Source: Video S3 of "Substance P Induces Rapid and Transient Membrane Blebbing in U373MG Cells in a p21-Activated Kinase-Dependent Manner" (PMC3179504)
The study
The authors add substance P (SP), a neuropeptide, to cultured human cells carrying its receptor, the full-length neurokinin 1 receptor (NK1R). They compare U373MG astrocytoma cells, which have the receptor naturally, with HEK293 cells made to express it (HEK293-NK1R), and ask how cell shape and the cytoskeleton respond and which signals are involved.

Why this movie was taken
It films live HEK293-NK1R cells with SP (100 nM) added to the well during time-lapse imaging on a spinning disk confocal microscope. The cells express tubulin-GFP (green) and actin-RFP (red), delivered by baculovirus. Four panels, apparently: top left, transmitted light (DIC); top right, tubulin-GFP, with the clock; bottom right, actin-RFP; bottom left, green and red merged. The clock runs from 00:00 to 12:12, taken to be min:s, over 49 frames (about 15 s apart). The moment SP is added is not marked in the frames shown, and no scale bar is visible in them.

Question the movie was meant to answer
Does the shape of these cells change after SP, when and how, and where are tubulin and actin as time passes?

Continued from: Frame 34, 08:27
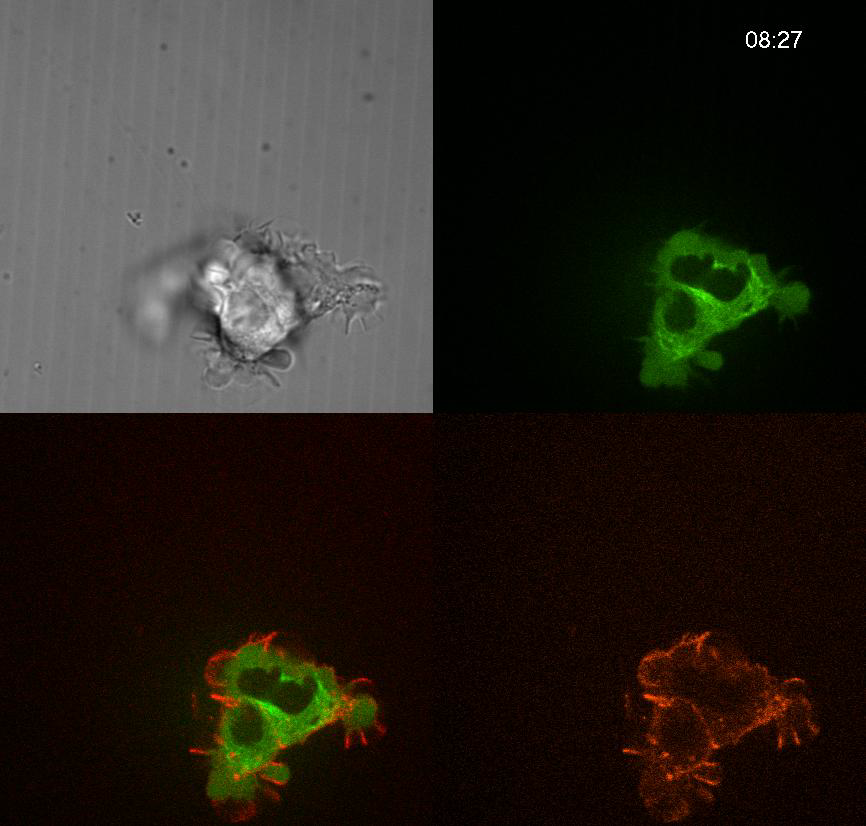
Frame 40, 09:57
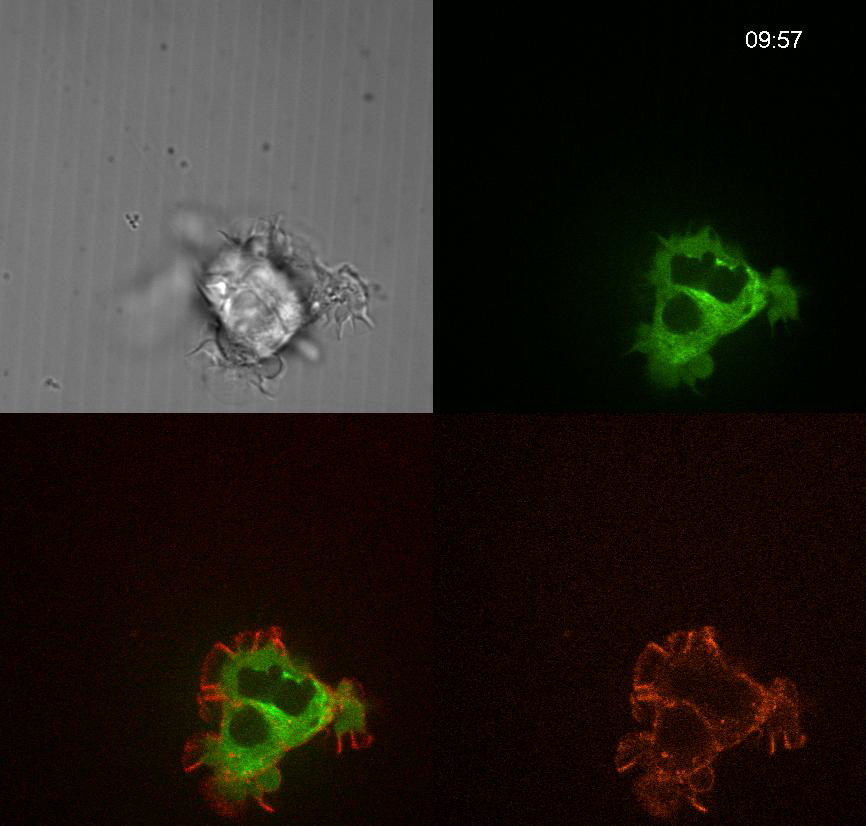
The anchored cells shift their margins from rounded blebs toward actin-ribbed, spiky ones, so actin assembly now shapes the edge more than pressure does. Along the lower arm, the round bleb shrinks by about 08:57 and a thin, faint sheet with actin-rich spikes spreads in its place, while a ribbed fan opens on the adjoining flank. The smooth tubulin-filled bleb beside it survives but draws closer to the body, and actin-RFP now rings it, as expected when a new cortex assembles and pulls a bleb back.

On the upper margin, the smooth lobe becomes a comb of actin spikes without clearly retreating, which favours outgrowth over retraction fibres. The far arm's knob turns angular and pulls inward, so its spikes may be retraction fibres. Dim tubulin-GFP in the spiky margins is probably soluble tubulin; the fibrous network stays around the nuclei.

Blebbing has not stopped: a blurred, rounded body, probably a bleb above the focal plane, appears beside the lower arm, and the detached cell shows a new blurred lobe.

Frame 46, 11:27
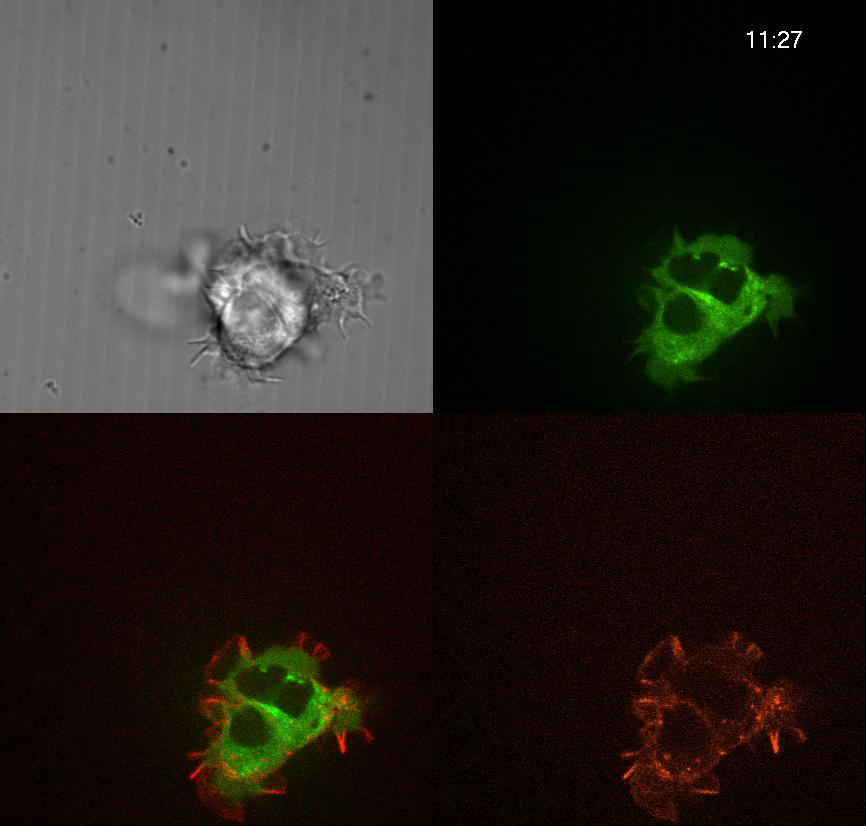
The anchored cells keep spiky, actin-ribbed margins as blebbing subsides along the lower arm, so actin assembly and bundling still dominate the edge. The smooth, actin-ringed bleb there is intact at 10:12, shrinks and loses its clear ring between 10:27 and 10:42, and has merged into the body by 10:57. This fits a re-formed cortex drawing it in, as I suggested. The straight actin spike that already stood beside the bleb outlasts it and swings toward the body margin, next to a thin sheet with actin-RFP but little tubulin-GFP at its edge.

On the upper margin, the comb thins and a smooth, tubulin-filled lobe broadens behind the remaining spikes. Its lack of a strong actin rim could mean renewed blebbing, or simply cytosol filling a spreading protrusion. A nearby spike thickens and gains tubulin-GFP at its base, but this does not show microtubule entry.

The far arm's two main spikes converge at their tips, probably bending or bundling together, while actin puncta gather in its knob. Fibrous tubulin stays around the nuclei, and the contact holds. The detached cell carries a more clearly rounded lobe, so bleb-like reshaping probably continues there.

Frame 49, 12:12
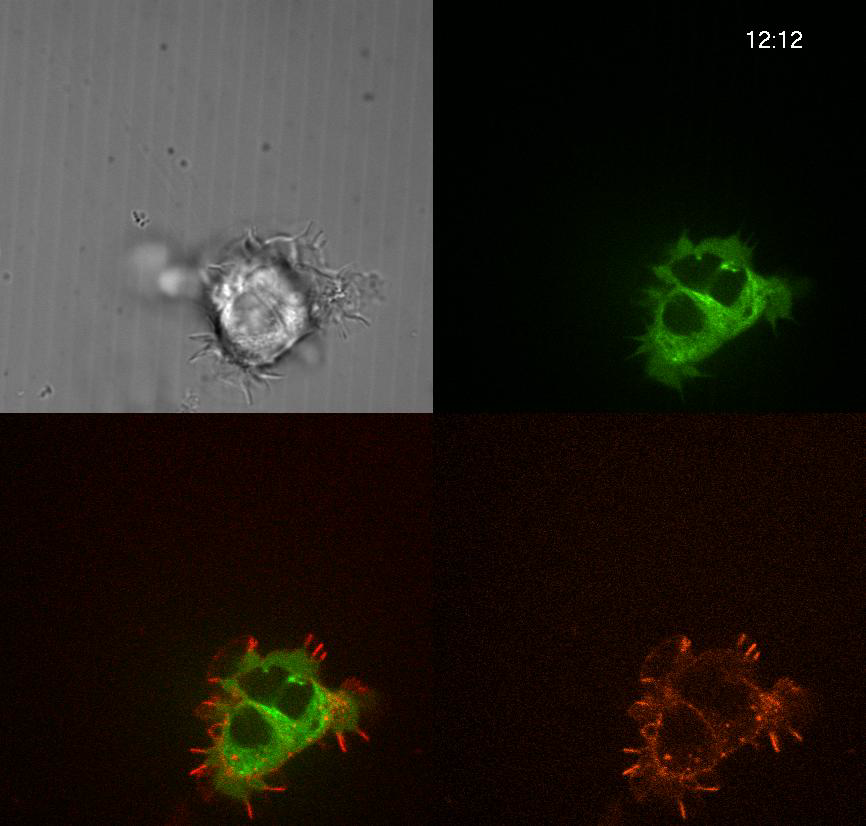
The anchored cells end the movie with margins that are increasingly spiked, as actin gathers into discrete bundles while broader lobes and sheets recede. At the lower arm, the thin actin-RFP sheet fades and a straight spike stands in the area it covered by 11:57, so this bundle could be a retraction fibre or a filopodium formed within the sheet. On the upper margin, the smooth tubulin-filled lobe becomes pointed and separate parallel actin rods sharpen beyond it, which favours a spreading protrusion over the renewed blebbing I considered. The far arm's two converging spikes now look like one rod, supporting bundling.

The detached cell's large blurred lobe shrinks steadily as a compact bright lobe appears at its base, consistent with bleb retraction driven by a rebuilt cortex, though a change in height could contribute.

Fibrous tubulin still surrounds the nuclei and the contact holds. The cells have therefore not returned to their spread shape by 12:12; without a control or marked addition time, SP remains the probable trigger.

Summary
The cells balance substrate adhesion against cortical actin tension, with microtubules supporting the cell bodies. At 00:00, three cells are spread and joined. SP was probably added in the pause between 00:30 and 00:57, when the clock skips 27 s and the lighting jumps. From about 01:12, actin-RFP leaves the cytoplasm and sharpens at the cortex of the two lower cells, their arms begin to draw in, and the upper cell's tip forms a rounded, bleb-like lobe. By 02:12 the upper cell's arm recoils, and by 02:27 most of that cell has lifted away. Tubulin-filled blebs then grow on the anchored pair, reaching several sites by 03:57. Initially weak in actin, some blebs later gain an actin rim, consistent with pressure pushing membrane outward before the cortex rebuilds. A thin sheet starts at about 03:30, and blebs then alternate with actin-edged sheets and spikes; by 12:12, discrete actin rods dominate. Fibrous tubulin stays around the nuclei, and the anchored pair remains joined. SP may have activated Rho and ROCK through NK1R, raising myosin tension; ROCK inhibition blocks SP-induced blebbing in HEK293-NK1R cells (PMC3443220), but this movie does not test the pathway.

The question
The movie answers most of it. Shape clearly changes: spread arms (00:00) give way to compact ends and an early bleb (01:57), recoil (02:12), widespread blebbing (03:57), mixed blebs and spikes (08:27), and a rounder, spiky pair (12:12). Tubulin-GFP remains fibrous in the cell bodies and fills blebs evenly, probably as soluble tubulin. In a companion recording, a HEK293-NK1R cell cluster treated with colchicine still blebs after SP, so intact microtubules are probably not required. Actin-RFP moves to the cortex, outlines some blebs by 03:57, and concentrates in rods by 12:12. If SP arrived in the 00:30–00:57 pause, actin responded within about 15 to 42 s and the arm recoiled 75 to 102 s after addition. In a companion recording with labelled addition, HEK293-NK1R cells contract and bleb within about 30 s. The addition is still inferred, and without a mock-addition control SP remains only the probable trigger. The detached cell's tubulin and actin are lost from focus, so distributions are known mainly for the anchored pair.

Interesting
The nucleus of one anchored cell is slightly waisted at 00:00, appears as two profiles by 02:27 as the cells contract, and is again one continuous two-lobed outline from about 06:57, with bright tubulin-GFP in the notch. A single nucleus that folds, or is lifted so that the plane misses its waist, fits this better than two nuclei; contraction, or pushing by microtubules, may deepen the fold. I am fairly sure of the sequence, unsure of the cause. Three-dimensional imaging with DNA and lamina markers, with and without ROCK inhibition, would test this.

Late actin rods look brightest outside the cell body, with only faint tubulin-GFP in the spikes. They could be filopodia or retraction fibres, possibly of both kinds; I am confident of the rods, not their origin. Faster membrane imaging, fascin and adhesion markers, and formin inhibition could separate these.

The upper cell detaches while its neighbours stay anchored and joined. Weaker adhesion, stronger contraction or different receptor levels could explain this; with one example, I am unsure. Paxillin imaging, traction-force microscopy and tagged NK1R across many clusters would help.

